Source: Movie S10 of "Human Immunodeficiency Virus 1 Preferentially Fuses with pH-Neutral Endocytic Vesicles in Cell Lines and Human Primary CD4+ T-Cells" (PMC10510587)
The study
The authors label HIV-1 pseudoviruses with three fluorescent markers and track single particles on living cells, to find out where in or on the cell they fuse.

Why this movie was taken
It is one of the single-particle examples from activated primary human CD4+ T cells, exposed to pseudoviruses carrying the HXB2 Env (CXCR4-using); no drug treatment is mentioned. Red: Gag-iCherry, the viral content marker, which leaves the particle if it fuses. Green: EcpH-ICAM1, a pH sensor on the outside of the virus, quenched at low pH. Blue: DiD, a lipid dye in the viral membrane, whose spot persists or fades depending on how far it is diluted. A particle with all three looks white. A white arrow marks the particle of interest. Single merged panel, cropped and pixelated; the cells themselves are not labelled. Frames are maximum projections of confocal stacks (8-12 planes, 0.7 µm apart), taken every 18-35 s according to the methods. Printed clock 0 to 13 min. Scale bar 2 µm.

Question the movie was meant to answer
Does the signal of each of the three markers in the arrowed particle change over time, and if so when?

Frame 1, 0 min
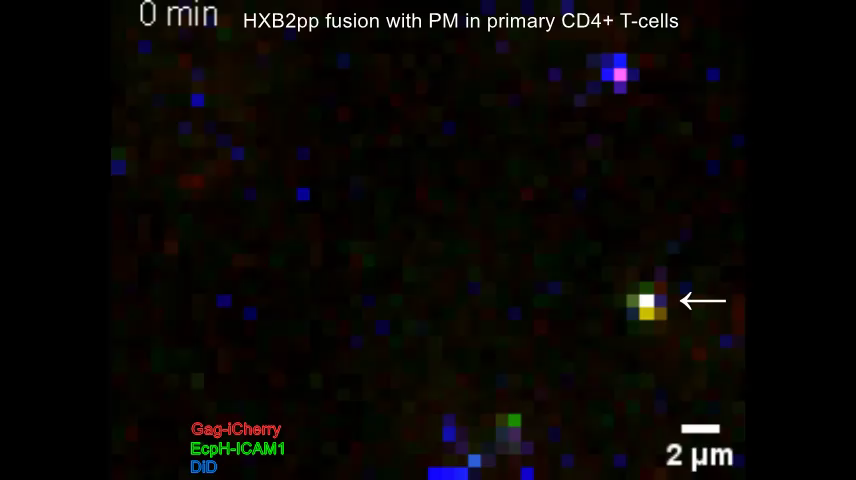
An HIV-1 pseudovirus enters a CD4+ T cell when its Env binds CD4 and then, for HXB2, the co-receptor CXCR4. Env then refolds and pulls the viral and cell membranes together until a pore opens and the core passes into the cytosol. This needs no acid, so in principle it could happen at the plasma membrane or inside an endosome, and the three markers are meant to tell these apart. Release of Gag-iCherry reports a pore. EcpH-ICAM1 should dim beforehand if the virus has been carried into an acidifying compartment. DiD should spread and fade if it drains into the large plasma membrane, but stay as a spot if confined to a small endosome.

At 0 min the arrowed particle carries all three markers together, so it has kept its content and its membrane dye, and its outer face is not in a strongly acidic space. It is most likely unfused, either on the cell surface or in a compartment not yet acidified; the unlabelled cell cannot settle which. The on-screen title gives the authors' conclusion, plasma membrane fusion, which this frame alone cannot test. Another particle, farther up the field, has DiD and Gag-iCherry but little EcpH-ICAM1, so it may be in acid or may simply have incorporated little sensor.

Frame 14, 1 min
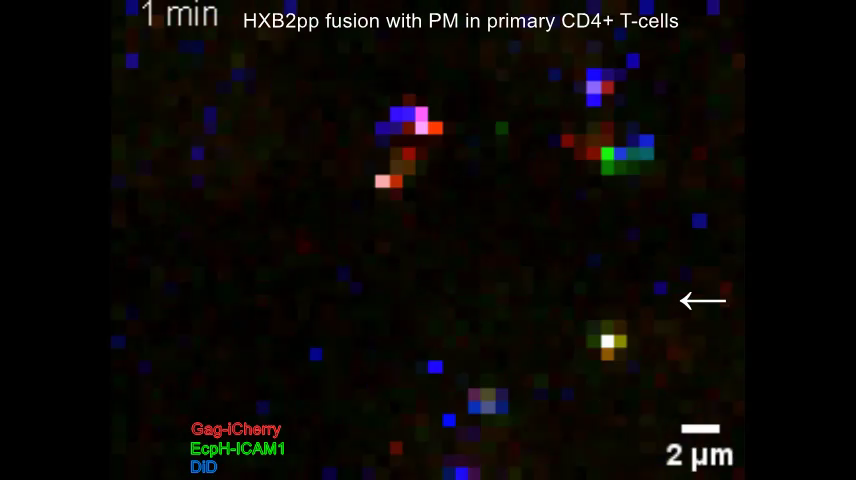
The arrowed virus has not visibly fused: it still carries Gag-iCherry, EcpH-ICAM1 and DiD together in one compact spot, so there is no sign of content release, acidification or dye dilution. It has moved about 3 µm, leaving the fixed arrow behind. That could be a surface-bound virus carried by a crawling or ruffling T cell, or a vesicle not yet acidified moving inside. The DiD and Gag-iCherry particle farther up moved only about a third as far, in a similar direction, so a shared cell movement may explain part of the motion but not all of it. With the cell unlabelled, motion alone cannot place the virus.

Other viruses have come into view in the upper part of the field, probably carried in by the medium or by cell movement. Their markers lie side by side, but this need not mean they have separated: a fast particle can shift between exposures if the channels are taken in turn, and clustered viruses would look similar.

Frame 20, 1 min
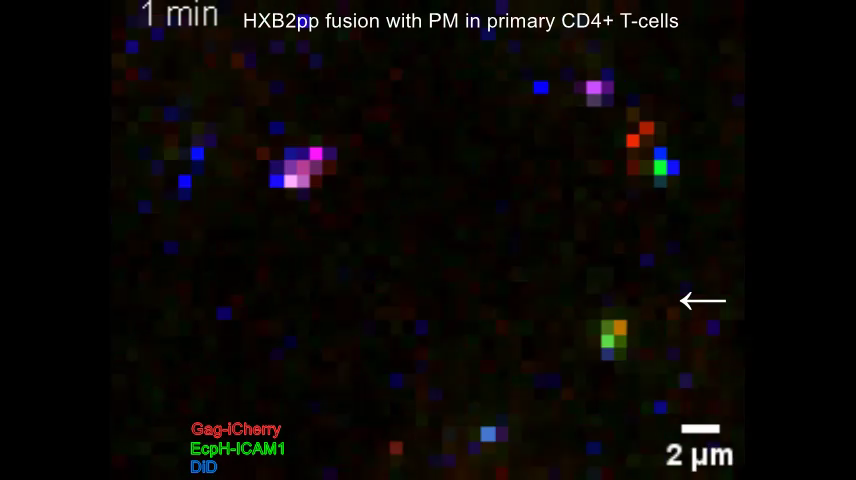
The arrowed virus still holds its content, its membrane dye and an unquenched sensor, so nothing points to fusion yet. DiD is weaker at its brightest point and shifted to one edge, but summed over the spot it is down by only about a fifth, and Gag-iCherry is down by rather more. Lipid draining into the plasma membrane ahead of a content pore, as in hemifusion, should remove DiD while leaving Gag-iCherry alone, so a small movement between exposures or a change in depth is likelier. EcpH-ICAM1 is as strong as before, which excludes strong acidification.

The virus has barely moved, consistent with tethering to a cell, whereas the two DiD and Gag-iCherry particles farther up have closed into one group and travelled several micrometres. Such unequal motion weakens the earlier idea of shared drift, at least for this interval.

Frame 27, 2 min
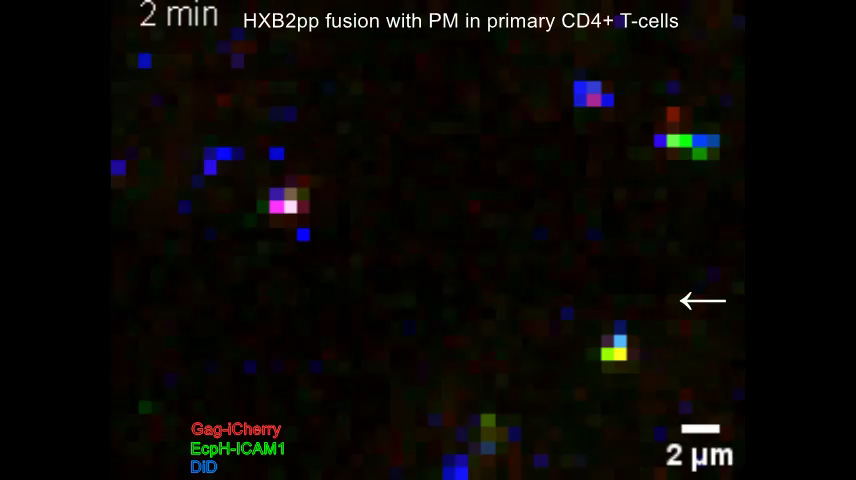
The arrowed virus still appears unfused. DiD is again clear on one side of the spot, overlapping EcpH-ICAM1, and Gag-iCherry and EcpH-ICAM1 are both as bright as at the start. Lipid diluted into a plasma membrane would not gather back onto the virus, so the dye is still in the viral membrane. The DiD offset has switched sides, which fits jitter better than a lasting separation, though single-pixel noise still limits confidence.

This virus therefore shows neither content release nor strong acidification. It has shifted less than 1 µm, consistent with tethering to a cell, perhaps while Env engages CD4 and CXCR4, which are unlabelled here.

The viral group farther up has tightened into a compact spot containing some EcpH-ICAM1 signal alongside DiD and Gag-iCherry, so at least part of it is probably not in strong acid.

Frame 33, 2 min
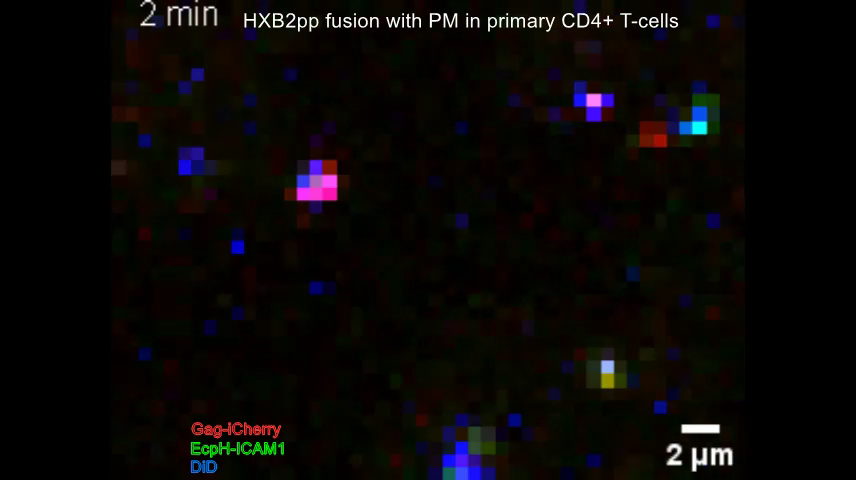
The arrowed virus still shows no sign of having fused. Gag-iCherry, EcpH-ICAM1 and DiD all remain in one small spot, which I follow by continuity because the arrow is no longer shown. The spot is somewhat dimmer, but Gag-iCherry and EcpH-ICAM1 fall together while DiD persists. Content release should remove Gag-iCherry alone, and acidification EcpH-ICAM1 alone, so a shift in depth or between pixels is likelier. The virus moved about 1.4 µm, more than in the previous step, so if it is tethered, its attachment site probably moves with the membrane.

The viral group farther up moved about 2 µm and is now mostly Gag-iCherry and DiD. Its EcpH-ICAM1 has come and gone before, so one weak reading does not establish acidification. Near the upper edge, a compact Gag-iCherry spot lies apart from EcpH-ICAM1 and DiD. Freed content should disperse into the cytosol, so this suggests separate particles or motion between exposures rather than fusion.

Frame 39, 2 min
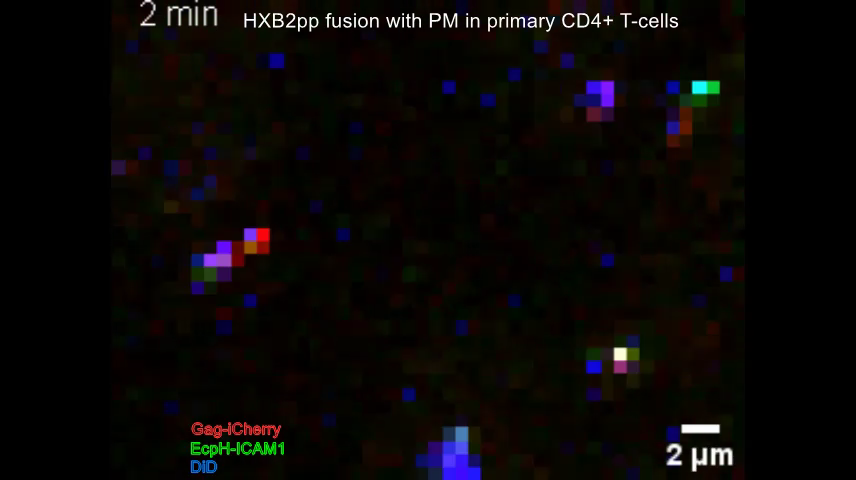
The arrowed virus still looks unfused. Gag-iCherry, EcpH-ICAM1 and DiD overlap again in one bright spot, so its content and membrane dye are retained and its outer face is not strongly acidified. This recovery supports reading the previous dimming as a shift in depth or sampling. The virus moved only about 1 µm, still consistent with attachment to a slowly moving membrane.

The viral group farther up travelled about 6 µm and now forms a chain roughly 4 µm long. Gag-iCherry and DiD occur in both halves, with faint EcpH-ICAM1, so the group has not simply emptied its content. Either clustered viruses are separating, or, because the chain lies along the direction of travel, they moved while the stack was being recorded. Crawling T cells can reach roughly this speed, but vesicle transport or medium flow could also explain it. Its much larger displacement suggests that the two are not riding together on one rigidly moving surface.

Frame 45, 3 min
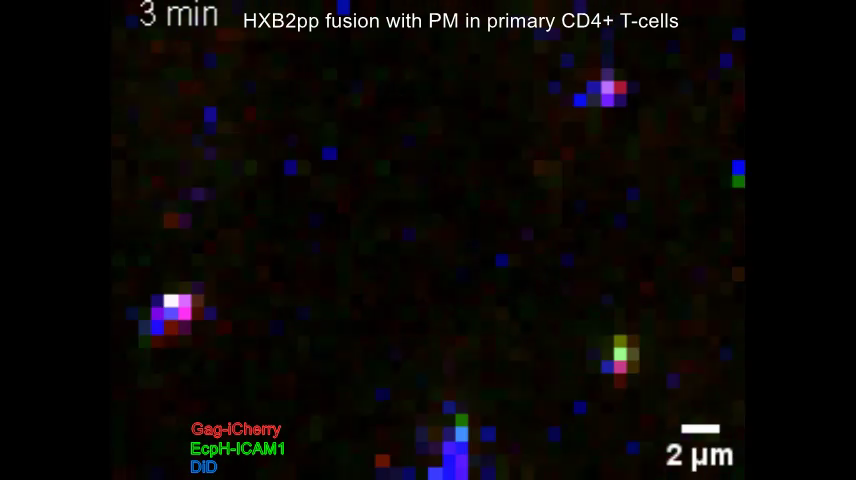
The arrowed virus still holds its content, so there is no sign of a full fusion pore. Gag-iCherry persists beside and partly overlapping a bright EcpH-ICAM1 signal, which argues against both content release and strong acidification. DiD has shifted from the core of the spot toward one edge, but its total is unchanged, so the dye has not drained into a larger membrane. The virus has moved less than about half a micrometre, as expected if it is held on a cell, perhaps through CD4.

The travelling viral group advanced about 4 µm and drew back from a chain into a compact cluster, so the chain was not yet a lasting separation. Motion during recording or a flexible cluster could explain it. EcpH-ICAM1 is again strong where it overlaps Gag-iCherry and DiD, so at least some of these viruses are intact and not strongly acidified, and the earlier weak readings were probably not quenching.

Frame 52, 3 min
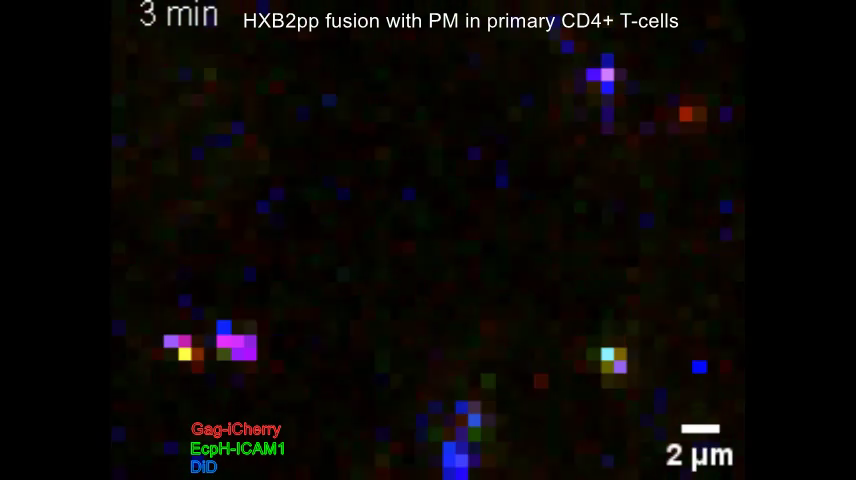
The arrowed virus remains unfused as far as the markers show. DiD is again clear in the spot, overlapping EcpH-ICAM1 on one side and Gag-iCherry on the other, so the viral membrane has kept its dye. Gag-iCherry is dimmer than at the start but present, within the range of its earlier fluctuations, and bright EcpH-ICAM1 argues against strong acidification. The virus moved less than about half a micrometre, as if held in place, possibly while Env recruits receptors, though nothing here reports that.

The travelling group now appears as two clusters about 3 µm apart with a dark gap between them. Both hold Gag-iCherry and DiD, so neither has emptied, but EcpH-ICAM1 is strong in one and faint in the other. That difference suggests distinct viruses coming apart. The weak sensor signal could reflect local acidity or low sensor incorporation, and motion during the stack could still exaggerate the gap.

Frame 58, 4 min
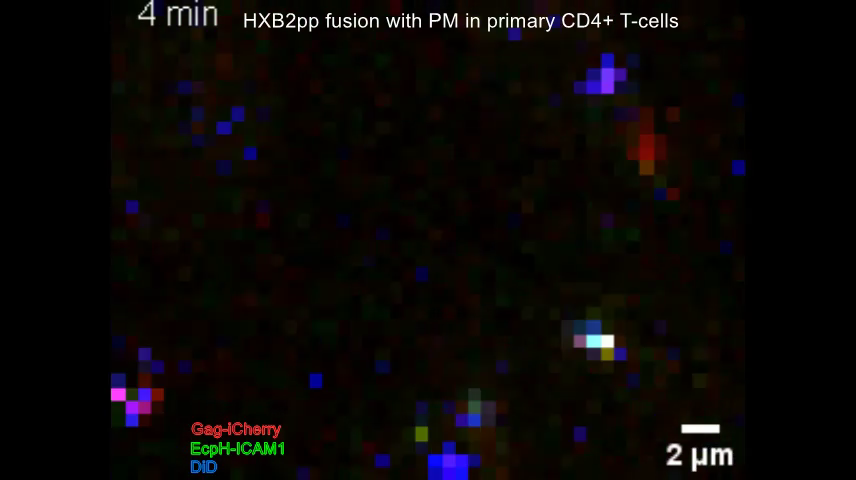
The arrowed virus still holds all three markers, so nothing indicates that it has fused. Gag-iCherry is again strong where it overlaps EcpH-ICAM1 and DiD, so its recent dimness was probably sampling rather than slow content leakage through a small pore. Bright EcpH-ICAM1 argues against a strongly acidic compartment, and DiD remains in the spot rather than draining away. The virus moved a little over 1 µm after two nearly still intervals, probably because the membrane holding it shifted, although movement in a vesicle not yet acidified would look the same.

The travelling group moved about 5 µm and is now partly cut off by the edge of the field, so whether its two clusters rejoined is unclear. The visible viruses retain Gag-iCherry and DiD; weak EcpH-ICAM1 there may mean only that the sensor-bearing virus has left view.

Near the upper DiD-rich spot, a Gag-iCherry signal with little DiD stretches over about 3 µm. It could be a moving particle or cell autofluorescence, and does not by itself show released content.

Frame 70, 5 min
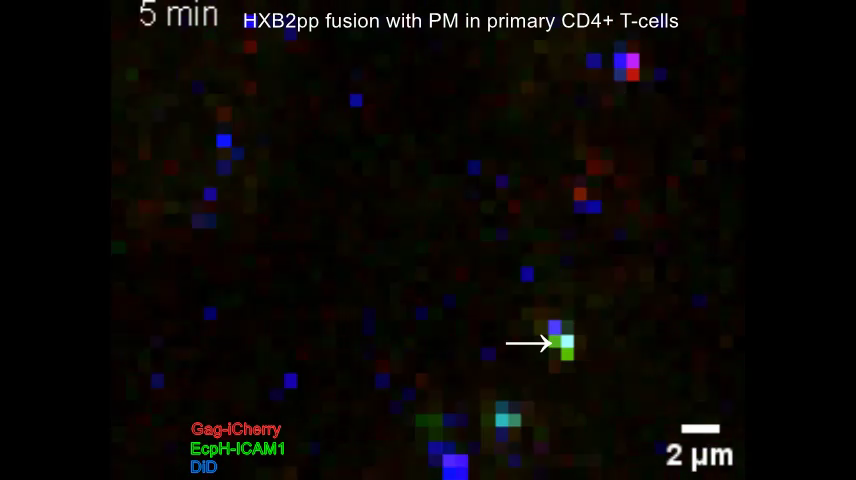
The arrowed virus still holds its content, membrane dye and bright sensor, so it has not fused. Gag-iCherry was strong partway through the interval and is now about a quarter weaker, no lower than in dips it has already recovered from, so this is not evidence of a pore. EcpH-ICAM1 stays bright, which excludes strong acidification. DiD weakened in the core and then returned, so it has not drained into a large membrane. The authors' arrow reappears here and points to this spot, which confirms that the particle followed by continuity is theirs.

The virus moved about 2 µm early on and then almost stopped, compatible with a shifting cell surface or a vesicle not yet acidified.

The travelling group has left view. The elongated Gag-iCherry signal higher up has faded and broken up without a traceable virus, so it remains uninterpretable as release.

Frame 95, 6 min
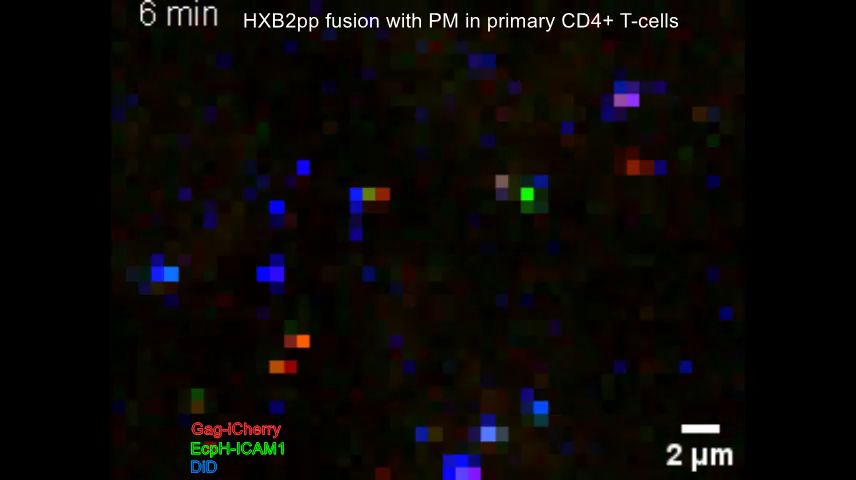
The arrowed virus now appears to fuse. It still held strong Gag-iCherry, EcpH-ICAM1 and DiD late in the 5th minute, but over the next two time points, about 50 s, Gag-iCherry on its sensor spot fell to near background, lower than in any earlier dip. DiD fell to about half its usual level and lies only at the edge, while EcpH-ICAM1 kept roughly three quarters of its signal with no dimming beforehand. A pore opening at neutral pH would empty iCherry in this way, and DiD thinning out together with it points to the large plasma membrane. Similar sensor-bearing viruses can also lose content through spontaneous membrane defects (PMC4749635), but a leak alone would not explain the dye. One time point of full loss still needs persistence.

A second particle with Gag-iCherry and DiD was already visible about 1.5 µm away while the arrowed virus was full, and a weak one remains at that distance after the loss. It is probably a neighbouring virus rather than content leaving this one.

The virus travelled about 8 µm in about 75 s, then slowed as it emptied. The upper DiD and Gag-iCherry particle shifted the opposite way and kept its content. Several other labelled particles appeared together elsewhere, probably brought into view by cell or medium movement.

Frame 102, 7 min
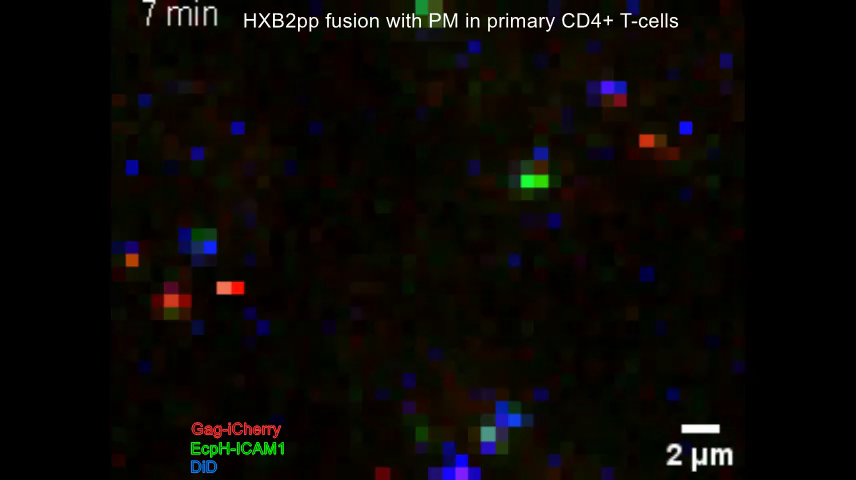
The arrowed virus looks more convincingly fused: it has stayed low in Gag-iCherry and DiD into a further time point, while EcpH-ICAM1 remains as bright as before the loss. An open pore would let iCherry escape into the cytosol, and viral lipid draining into the large plasma membrane would dilute DiD. The bright sensor argues against acidification. The loss is not a field-wide fade, because other viruses nearby still show strong Gag-iCherry or DiD.

The weak three-marker signal that lay about 1.5 µm away is no longer distinct, leaving only faint traces beside the main spot; the neighbouring virus may have left the imaged depth or moved too close to resolve. A little Gag-iCherry and an edge of DiD persist, so incomplete release or that neighbour could account for them.

The virus moved under 1 µm. The Gag-iCherry and DiD particles across the field have rearranged too far to be matched.

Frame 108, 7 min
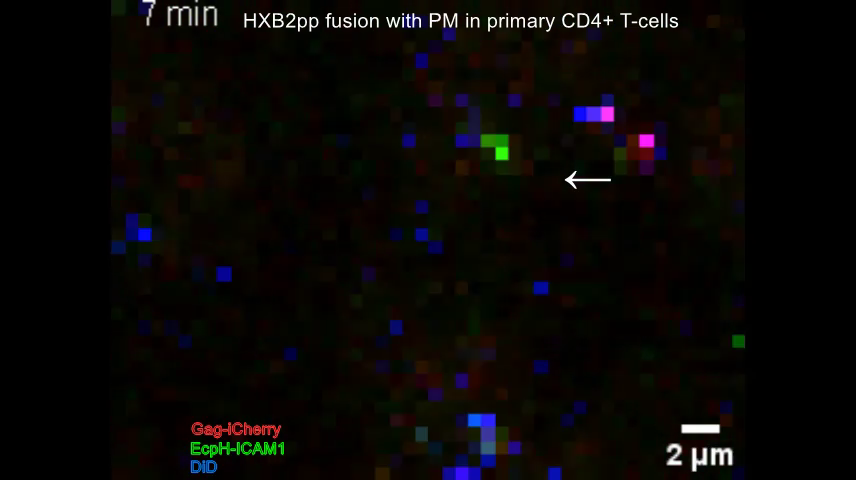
The fused state is holding: the arrowed virus still lacks clear Gag-iCherry, while EcpH-ICAM1 stays bright in a compact spot, and the authors' arrow has reappeared beside it. The content has probably escaped through a pore without strong acidification beforehand. The faint DiD seen beside the spot one reading ago is gone from it. Only weak DiD lies about 1.5 to 2 µm away, near noise level, so viral lipid has probably thinned into a large membrane such as the plasma membrane.

The sensor has not spread like the dye. A transmembrane protein diffuses more slowly than lipid, and ICAM1 could be held by LFA-1 on the T cell, though neither is tested here.

The remnant moved about 2.5 µm, so it is still being carried. Two viruses nearby carry strong Gag-iCherry and DiD, which argues against general fading. However, one of them seemed to lack DiD a moment ago, so the arrowed virus's dye loss needs its persistence as evidence.

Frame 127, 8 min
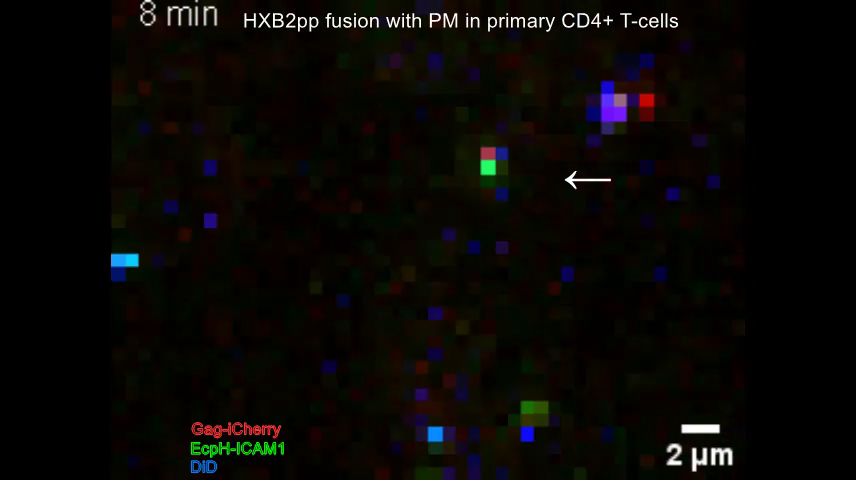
The arrowed virus still reads as emptied, although some Gag-iCherry and DiD is again close to its sensor. Over three time points the Gag-iCherry around the spot amounts to only about a quarter to two fifths of its level before the 6 min loss, and it peaks not on the sensor but just beside it, on its upper side each time; it partly overlaps the sensor only once. DiD partly returns in the same place. iCherry freed into the cytosol cannot gather again, so this is most likely the neighbouring virus seen before the loss, now too close to resolve cleanly. Partial release that left some content trapped is the main alternative.

EcpH-ICAM1 dimmed by about a quarter, brightened and dimmed again, so lasting acidification is not supported. The spot moved back and forth by about 1 to 2.5 µm, ending about 1 µm from its start, compatible with a remnant on a moving membrane.

Of the two viruses nearby, one keeps Gag-iCherry and DiD, while the other's DiD comes and goes beside persistent Gag-iCherry, showing how unreliable one dye reading is here.

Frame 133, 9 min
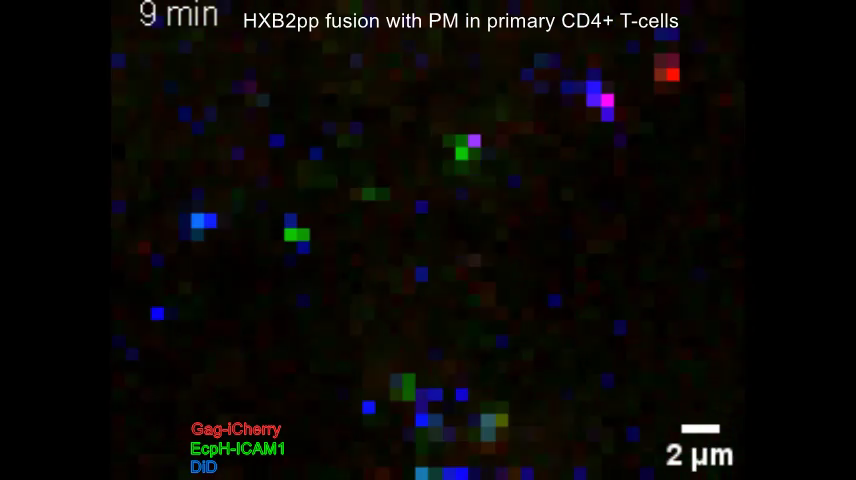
The sensor spot left by the arrowed virus remains empty of content. Gag-iCherry and DiD overlap at one point about 1 µm from it, on the same upper side as before, with almost none on the sensor itself. Gag-iCherry there is weak but its DiD is strong, so this looks like a separate virus that has kept its membrane dye, riding beside the fused remnant; motion between exposures is a less likely cause because the side does not change. EcpH-ICAM1 is spread a little but not reduced in total, so there is no sign of acidification. The pair moved together by about 1.6 µm.

Farther up, the Gag-iCherry particle has moved away from its DiD-rich neighbour, from about 2 to 4 µm apart, so they are probably separate viruses. Elsewhere, a sensor-bright particle without clear Gag-iCherry has appeared. No content loss was seen there, so this appearance alone cannot prove fusion.

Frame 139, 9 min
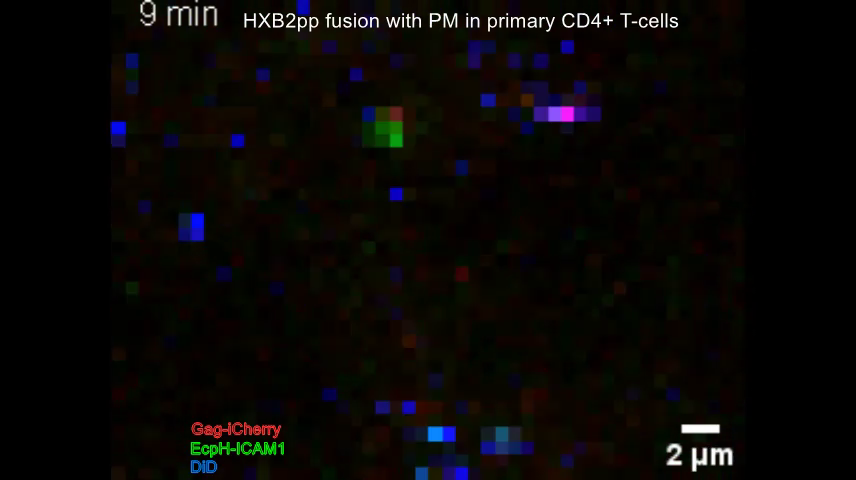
The arrowed virus stays content-free: the sensor spot has almost no Gag-iCherry or DiD. What has weakened is the companion on its upper side, where Gag-iCherry is now dim, about 1.4 µm away, and the DiD that overlapped it is gone, probably because that virus has shifted in depth. EcpH-ICAM1 is lower at its peak but spread over several pixels with nearly the same total, which fits motion during recording better than quenching in acid. The sensor and its companion moved together by about 4 µm, so the second virus is probably travelling with the first.

The upper Gag-iCherry and DiD virus moved about 2 µm in roughly the same direction while a DiD spot across the field barely moved, so local cell movement is likelier than drift. The sensor-bright particle and the separate Gag-iCherry particle are no longer visible, probably having left the imaged volume.

